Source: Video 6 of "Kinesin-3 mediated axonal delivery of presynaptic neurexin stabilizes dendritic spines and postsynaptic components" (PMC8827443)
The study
The authors use live and confocal imaging in the nematode C. elegans to study how synapses between cholinergic motor neurons and GABAergic DD motor neurons form and are maintained. They ask what the presynaptic adhesion protein neurexin (NRX-1) does there and how it reaches axon terminals.

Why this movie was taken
It is part of the live imaging of NRX-1 in axons; a companion movie shows the synaptic vesicle marker SNB-1::GFP in the same kind of axon. A young adult, immobilised with muscimol on an agarose pad, expresses NRX-1::GFP (neurexin fused to GFP) in cholinergic motor neurons from the unc-129 promoter. The background is presumably wild type (not stated in the caption). The view is one cholinergic commissure, by spinning disk confocal with a 63x objective. Single panel, inverted grey scale: darker means more NRX-1::GFP. The label CB marks the cell body side (CB is defined as cell body elsewhere in the paper). Exposure 100 ms, recorded for 30 s; the file has 281 frames, displayed at 25 fps. No scale bar or clock is printed.

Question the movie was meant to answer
Does NRX-1::GFP signal move along the commissure and, if so, in which direction relative to the cell body, how fast and how often?

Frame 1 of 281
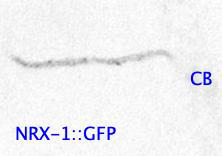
The axon in view belongs to a cholinergic motor neuron, probably of the DA or DB class, in which unc-129 has been used to express NRX-1::GFP (PMC6057746). From a cell body on the ventral side, such neurons send an axon around the body wall as a commissure to the dorsal nerve cord, where it synapses onto muscle. Dorsal cholinergic neurons also drive the VD GABAergic neurons there, whereas adult DD neurons take their cholinergic input ventrally, from VA and VB (PMC7986531). In earlier work NRX-1::GFP expressed this way formed puncta with RAB-3 at those dorsal synapses (PMC6057746). The commissure is mainly a conduit, so NRX-1 seen here is likely in transit or resident in the axonal membrane. Neurexin is a single-pass membrane protein: it is made in the soma, passes through ER and Golgi, and should leave in vesicles. In axons generally, kinesins carry such cargo outward on plus-end-out microtubules and dynein brings it back; UNC-104/KIF1A, the synaptic vesicle precursor motor, is a plausible carrier here.

At the start, NRX-1::GFP already fills the whole visible commissure, as a faint continuous signal with denser spots, notably one in the half nearer the cell body and others in the half farther away. The spots probably are carriers or clusters of carriers, and the continuous signal could be surface NRX-1 or many unresolved vesicles. One frame cannot tell moving cargo from stalled cargo; the next 30 s test whether spots travel, in which direction, and how fast and often.

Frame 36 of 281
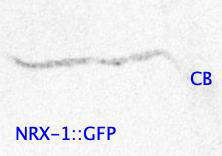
Over these roughly 3.7 s, the axon keeps at least one NRX-1 pool parked. The dense spot in the cell-body-side half of the commissure holds its place throughout, so it is probably a paused carrier, a cluster of carriers or NRX-1 held at a membrane site. At the roughly 1 µm/s typical of fast axonal transport in other neurons, a moving vesicle would have shifted by a few micrometres.

Farther from the soma, the NRX-1 pattern is less stable: small dense spots appear, fade and in one case return at nearly the same position, without tracing a clear path either way. Many carriers crossing within an axon too thin to resolve them could produce this, but so could noise from brief exposures of a dim signal. The paler stretch between the two halves also varies without a trend. Direction, speed and frequency of transport therefore remain open.

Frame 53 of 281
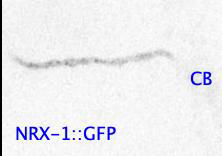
The axon now appears to release its parked NRX-1 pool and carry it outward. The dense spot in the cell-body-side half holds still for roughly the first half second. Over the next second or so, a compact spot appears progressively farther from the soma, reaching the formerly paler stretch between the two halves, while the old site loses its dense signal. The shift covers about an eighth of the visible axon and far exceeds the slight drift of the whole image.

This is best read as a paused carrier resuming anterograde transport, which weakens my earlier alternative of NRX-1 held at a membrane site. A kinesin, possibly UNC-104/KIF1A, probably pulls it along plus-end-out microtubules, but the movie does not identify the motor. Without a scale bar, speed in µm/s cannot be read off, and one run gives no frequency. Spots farther out still flicker without clear tracks, so traffic there, including any retrograde movement, remains unresolved.

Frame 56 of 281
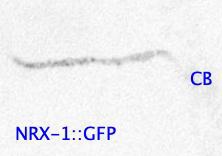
The carrier that had just run outward now appears to slow sharply or pause. Over these roughly 0.3 s its dense NRX-1 spot remains distinct between the two halves of the commissure. Nearly all of its small shift away from the soma matches the drift of the whole image. At its earlier pace it should have advanced a few percent of the visible axon, which would exceed what little shift remains.

Stop-and-go movement is common for axonal vesicles in other neurons. Here the carrier's motors may have detached or stalled, or opposing dynein may be holding it back, but three frames cannot separate a true pause from a brief slowing.

Some faint signal lies near its old parking site, so part of that pool may have stayed behind, though the change is no larger than flicker. Farther out, NRX-1 density still fluctuates without a directional track, so this interval adds no second transport event.

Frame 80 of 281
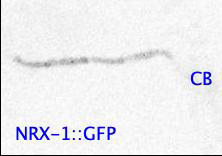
The carrier resumes its outward run, so the halt I suspected was brief. Over these roughly 2.6 s its dense NRX-1 spot goes from the gap between the two halves of the commissure into the half farther from the soma, covering about another eighth of the visible axon. The image itself drifts slightly toward the soma, so drift cannot explain this.

The pace is uneven and slower overall than in the first run: the carrier creeps through most of the interval, makes a quicker step near its end, then hardly moves in the last 0.4 s. A kinesin team on the cargo that detaches and rebinds, or works against dynein or obstacles, would probably produce this.

Some dense signal remains at the edge of the farther half, behind the spot. This may be resident NRX-1 or cargo left behind, and it makes the track less certain here than before. Another dense patch farther out has no traceable path, and no retrograde run is evident.

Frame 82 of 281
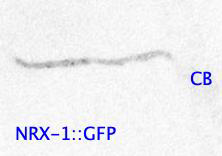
The carrier stays paused in the half of the commissure farther from the soma. Over these roughly 0.2 s its dense NRX-1 spot remains distinct, and its slight shift toward the soma is no more than the drift of the whole axon, so it is not a retrograde step. At the pace of its first run it should have advanced 2-3% of the visible axon. Added to the near-standstill noted before, this makes a pause of about 0.6 s, longer than the earlier halt was followed. Its motors have probably detached or stalled again, or the cargo may be tethered locally; the frames cannot distinguish these.

The denser NRX-1 at the edge of this half, behind the carrier, and the patch farther out both become less distinct without a spot leaving either site. That is within the usual flicker, so neither counts as a departure, and no second carrier is evident.

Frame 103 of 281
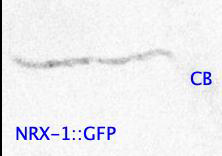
The NRX-1 carrier restarts and makes a third outward run, so its last pause was also temporary. Its dense spot stays put for another 0.3 s, barely moves over the next half second or so, then appears progressively farther from the soma for about 1.3 s. It covers roughly another eighth of the visible axon, leaving its old site paler. The pause therefore lasted about 1.5 s in all. Image drift is too small to explain the run.

This run is steadier than the second and somewhat slower than the first. Every sustained displacement so far has been outward, as expected if kinesin dominates on this cargo, with stops from detachment, stalling or a brief tug-of-war with dynein. In C. elegans motor neurons, most pauses of synaptic vesicle precursors occur at microtubule ends (PMC7873188), so this carrier could also be waiting to switch from one microtubule to the next; the movie does not show the microtubules.

The carrier ends close to where the patch farther out used to lie, so from here the two may be hard to tell apart. The denser NRX-1 at the near edge of this half stays behind, probably a separate resident or paused pool. No retrograde run or second carrier is evident.

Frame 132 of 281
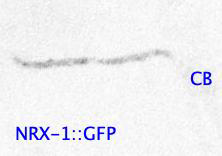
The NRX-1 carrier keeps running outward and then stops in the bend near the far end of the visible axon. It was not captured at the site of the earlier patch, where I feared losing it: it slows to about a third of the first run's pace for the first 0.7 s or so, then takes up that pace again for about 0.9 s. By then it lies about a seventh of the visible axon beyond its start here. It holds still in the bend for about half a second, still compact, and over the next half second it fades into the surrounding NRX-1. Image drift accounts for little of this.

The changes of pace fit a motor team that partly disengages and recovers. The halt could be another ordinary pause, and the fading could be partial defocus, separation of clustered vesicles or loss among other NRX-1; the frames cannot distinguish these.

Since leaving its parking site, this cargo has crossed about 60% of the visible commissure in roughly 8 s, pauses included, always away from the soma. NRX-1 at the near edge of this half remains behind. In the cell-body-side half a faint density shifts toward the soma for about half a second, but it is no clearer than ordinary flicker, so I do not count a retrograde run.

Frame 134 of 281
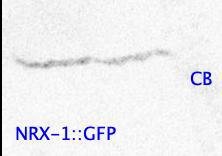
The NRX-1 carrier can no longer be followed with confidence in the bend near the far end of the visible commissure. Over these roughly 0.2 s, the small spot there fades and the densest NRX-1 signal lies closer to the soma, in the patch just before the bend. The whole image shifts toward the soma by only about 1% of the visible axon, which explains little of the displacement.

A dynein-driven reversal is unlikely, because the apparent jump of about an eighth of the visible axon would need several times the pace of the first outward run. More probably the carrier dimmed or left focus while a separate NRX-1 pool in the patch became more distinct. I therefore do not count a retrograde run; it would need a continuous track back toward the soma.

The pool at the near edge of this half remains in place, consistent with parked or resident NRX-1. No new departure is evident in the cell-body-side half.

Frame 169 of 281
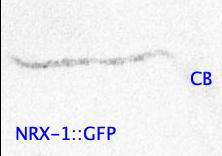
The axon probably sends out a second NRX-1 carrier, this time from the patch just on the soma side of the bend. A compact spot becomes distinct in the patch soon after the interval begins and holds its place for a little over a second. Over the next 1.9 s or so it appears successively farther out, until it merges with NRX-1 in the bend near the far end. The path spans about an eighth of the visible axon, at about half the pace of the first run, and drift is far too small to explain it. A kinesin is again the likely motor.

The link is only moderately secure, because the spot grows faint soon after it leaves and some dense signal stays at the patch for a while. In the last 0.4 s, a dense spot reappears in the patch itself. Dynein could have pulled the carrier back, but no path is visible; more probably other NRX-1 parked in the patch became more distinct. The pool at the near edge of this half stays in place and shows no track leading to the patch, so it still reads as resident or paused. Transport seen so far remains outward.

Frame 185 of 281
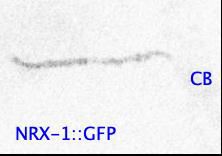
The axon keeps an NRX-1 pool parked in the patch near its far end, with no clear new transport run. The dense spot that reappeared there holds its place for about 1.2 s, apart from wobble no larger than the image drift. At the pace of the first run, a moving carrier would have crossed more than a tenth of the visible axon. This supports the earlier reading that the patch holds paused NRX-1, and no retrograde path appears that would suggest dynein was carrying it back.

In the last half second the spot loses its compactness. Dense signal appears first slightly nearer the soma, then slightly farther out, about 4% of the visible axon beyond the old site. That could be the start of an outward step, but the back-and-forth is more like flicker among several unresolved carriers.

The near edge of this half is still rich in NRX-1, so that pool persists while carriers pass it.

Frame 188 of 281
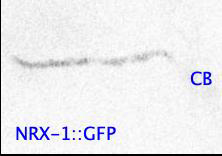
The axon makes no resolvable NRX-1 delivery step in these roughly 0.3 s. The possible outward start from the patch near the far end is not followed up: no compact spot advances beyond it, and its dense signal stays around the same place and spreads into a more even band. This favours my earlier reading of flicker among several unresolved carriers, or parked NRX-1, over a departure.

Midway along the farther half, NRX-1 looks denser, then less distinct, then denser again. That is too inconsistent from frame to frame to show a carrier arriving from either side. The whole axon shifts about 1% of its visible length toward the soma, so the similar small displacement of the signal is not dynein-driven transport. At the pace of the first run, a carrier would move only about 3-4% of the visible axon in this time, so a slow or dim one could still be missed. The pool at the near edge remains.

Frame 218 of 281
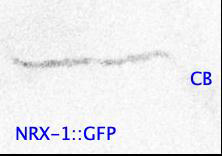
The axon probably sends out a third NRX-1 carrier, on a short outward run within the half farther from the soma. For about the first 2 s the dense sites in this half, including one near the bend, appear and fade without an order that traces a path. In the last 1.1 s or so, a spot between the near edge and the middle of this half appears successively farther out and arrives at a midway site, where it becomes compact. It covers about a tenth of the visible axon at somewhat less than the first run's pace, well beyond image drift, so another kinesin-driven carrier is plausible. The track is short and dim, which makes it less certain than the first carrier's.

At the very end a second dense spot is distinct at the bend near the far end. It lies too far from the midway site to be the same cargo, so it is probably a separate parked pool or carrier. Nothing here gives a continuous track toward the soma, so no retrograde run is counted.

NRX-1 in the cell-body-side half fluctuates without a track.

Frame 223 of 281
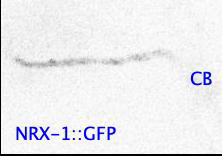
The axon holds its NRX-1 in place over this roughly 0.5 s, with no resolvable delivery step. The third carrier stays parked at the midway site it had just reached, apart from wobble close to the image drift, so its run ended in a pause like those of the first carrier. A stalled or detached motor team, or a microtubule end, could hold it there.

The compact spot at the bend near the far end loses its distinctness within a few tenths of a second. The two sites are about 16% of the visible axon apart, too far for one carrier to cross in so short a time at the first run's pace, and the midway spot was already present, so this is not a dynein-driven return. NRX-1 in the cell-body-side half still fluctuates without a track.

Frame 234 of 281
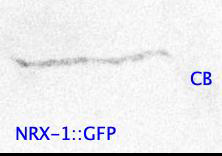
The axon probably starts to bring NRX-1 back toward the soma. During about the last 0.75 s a dense spot becomes distinct at the outermost visible stretch, beyond the bend, and moves in small steps into the bend, about 5% of the visible axon closer to the soma. It grows more compact as it goes. The whole axon drifts slightly the other way, so drift does not explain this. The pace is about half that of the first outward run and would be plausible for dynein, although the path is still short enough that neighbouring pools could imitate it.

Meanwhile the third carrier stays parked midway along the farther half for most of this roughly 1.2 s and becomes less distinct only at the end, without a track leaving the site. It is still visible when the spot appears beyond the bend, so the two are separate cargoes. No track is evident in the cell-body-side half.

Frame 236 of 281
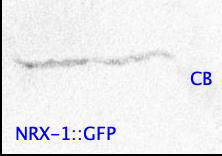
The NRX-1 carrier in the bend continues toward the soma. Over these roughly 0.2 s its densest signal, first elongated along the bend, becomes compact on the soma side. About half of the displacement is drift of the whole axon toward the soma; the rest is around 2-3% of the visible axon, close to the pace of the first outward run.

The step is short on its own, but it extends the inward movement from the outermost stretch without a break. That makes a dynein-driven return more likely than several unresolved carriers in the bend taking turns to dominate the signal. A track leaving the bend would settle it.

The midway pool stays less distinct, the near-edge pool remains, and no carrier leaves the cell-body-side half.

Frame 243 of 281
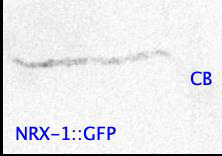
The axon now makes its first clear retrograde NRX-1 run. The dense spot in the bend near the far end moves toward the soma in consecutive small steps over about 0.7 s, covering roughly a tenth of the visible axon, while drift accounts for only about 1%. It stays compact throughout, and the bend no longer holds the densest signal. It moves at about the pace of the first outward run or slightly faster and slows a little in the last 0.2 s, short of the midway pool.

This joins the inward steps already seen in and beyond the bend into one continuous track, so alternation between parked pools is no longer a good explanation for them. Dynein probably pulls this carrier along plus-end-out microtubules, though the movie does not identify the motor. The cargo could be an endosome returning used NRX-1 or a precursor vesicle that has switched direction.

Fainter NRX-1 remains along the bend, as it did before the spot arrived. The cell-body-side half shows no clear run.

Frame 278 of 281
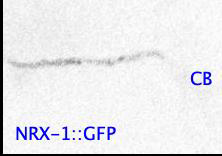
The axon carries its retrograde NRX-1 cargo on toward the soma, so the slowing I noted was brief. Over these roughly 3.7 s the dense spot passes the midway pool and the near edge of the farther half, crosses the paler stretch and moves on through the cell-body-side half. It advances about half of the visible axon, while the whole axon drifts 3-4% the other way. Its average pace is close to that of the first outward run, faster across the paler stretch and slower for about half a second just after it, but it makes no long stop.

The spot is faintest in the paler stretch, yet its successive positions there still join up, so one cargo is the best reading. The near-edge NRX-1 stays behind as the cargo passes, which supports a separate resident or paused pool.

Sustained runs of this kind fit dynein-driven transport, probably of recycled NRX-1 or a precursor vesicle turned back. This commissure therefore appears to move NRX-1 both ways, with a few clear runs in 30 s alongside paused pools.

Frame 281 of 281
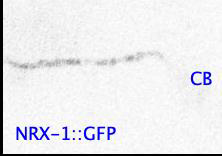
The axon carries its retrograde NRX-1 cargo one step closer to the soma before the recording ends. Over these roughly 0.3 s the dense spot in the cell-body-side half loses its distinctness, reappears nearer the soma, then lengthens and advances only slightly, about 6% of the visible axon in all. The axon itself hardly drifts, and the pace is of the same order as that of the earlier retrograde run. The brief loss of the spot makes this last step less certain, but it continues the existing track and supports dynein-driven transport over flicker among parked carriers. The near-edge pool stays behind.

Over 30 s, then, this commissure shows one clear outward run with pauses, two shorter and less certain outward runs, and one long retrograde run, alongside NRX-1 that stays put. The retrograde cargo crosses nearly four fifths of the visible axon in under 6 s without a long stop, whereas the first outward cargo takes about 8 s, pauses included, for about 60%. That fits kinesin-driven delivery plus dynein-driven return, though the motors and the kind of vesicle are not identified. The clearest runs move at very roughly an eighth to a seventh of the visible axon per second; without a scale, µm/s cannot be given, and dim or overlapping carriers make this a minimum count.

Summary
The cholinergic motor neuron uses its commissural axon as a conduit for NRX-1, which is probably carried in vesicles along microtubules between the soma and the dorsal synapses. NRX-1::GFP lies along the whole visible axon throughout, with denser pools that mostly stay put and flicker. A few carriers stand out from this background. One pool in the cell-body-side half stays parked for about 4 s, then travels outward in runs separated by pauses of up to about 1.5 s, stops in the bend near the far end at about 13 s and fades there. A second, less certain carrier leaves the patch just before the bend and moves outward between about 16 and 18 s. A third makes a short outward run at about 22 to 23 s and parks midway along the farther half. From about 24 s, a dense spot enters the outermost visible stretch, passes the bend and runs toward the soma, reaching well into the cell-body-side half by 30 s. Kinesin-driven delivery and dynein-driven return would explain these movements, but neither motor is identified here.

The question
The movie answers most of it. NRX-1::GFP does move along the commissure, in both directions. Outward movement is best shown by one carrier in frames 41–119, which covers about 60% of the visible axon; frames 148–166 and 207–217 show two shorter, likely runs. Movement toward the cell body is clear in frames 227–281, as one continuous track over nearly four fifths of the visible axon, including the paler stretch. The clearest runs average very roughly an eighth to a seventh of the visible axon per second, and the second and third outward runs are slower, but without a scale bar this cannot become µm/s. Three outward runs and one retrograde run in 30 s is a minimum, since dim or overlapping carriers are missed. In the companion SNB-1::GFP movie, more carriers stand out, also in both directions. One commissure cannot establish a typical frequency or directional bias.

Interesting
1. The first carrier parks, runs and pauses repeatedly. Its motors may detach and rebind, or compete with dynein; synaptic vesicle precursors in a C. elegans motor neuron pause mostly at microtubule ends (PMC7873188). I am confident of the pauses, not their cause. Kymographs in unc-104 partial-loss and dynein mutants, with labelled microtubule ends, could test whether pauses depend on motor balance or track ends.

2. NRX-1 stays dense beside a paler stretch between the two halves, even as carriers pass in both directions. This could be a paused reserve or surface NRX-1 held locally, though thickness or focus could contribute. I am confident that it persists. Photobleaching the pool, a cytosolic axon marker and surface labelling of NRX-1 would distinguish these.

3. The returning cargo comes in at the outermost visible stretch and crosses most of the axon without a long stop, unlike the outward carrier. It may be an endosome bringing back NRX-1 from the dorsal synapses, or a precursor that reversed beyond the visible axon. I am confident of the run, unsure of its origin, and one cargo each way cannot show that return is steadier than delivery. Photoconverting NRX-1 at terminals and two-colour imaging with endosome or vesicle-precursor markers would test this.

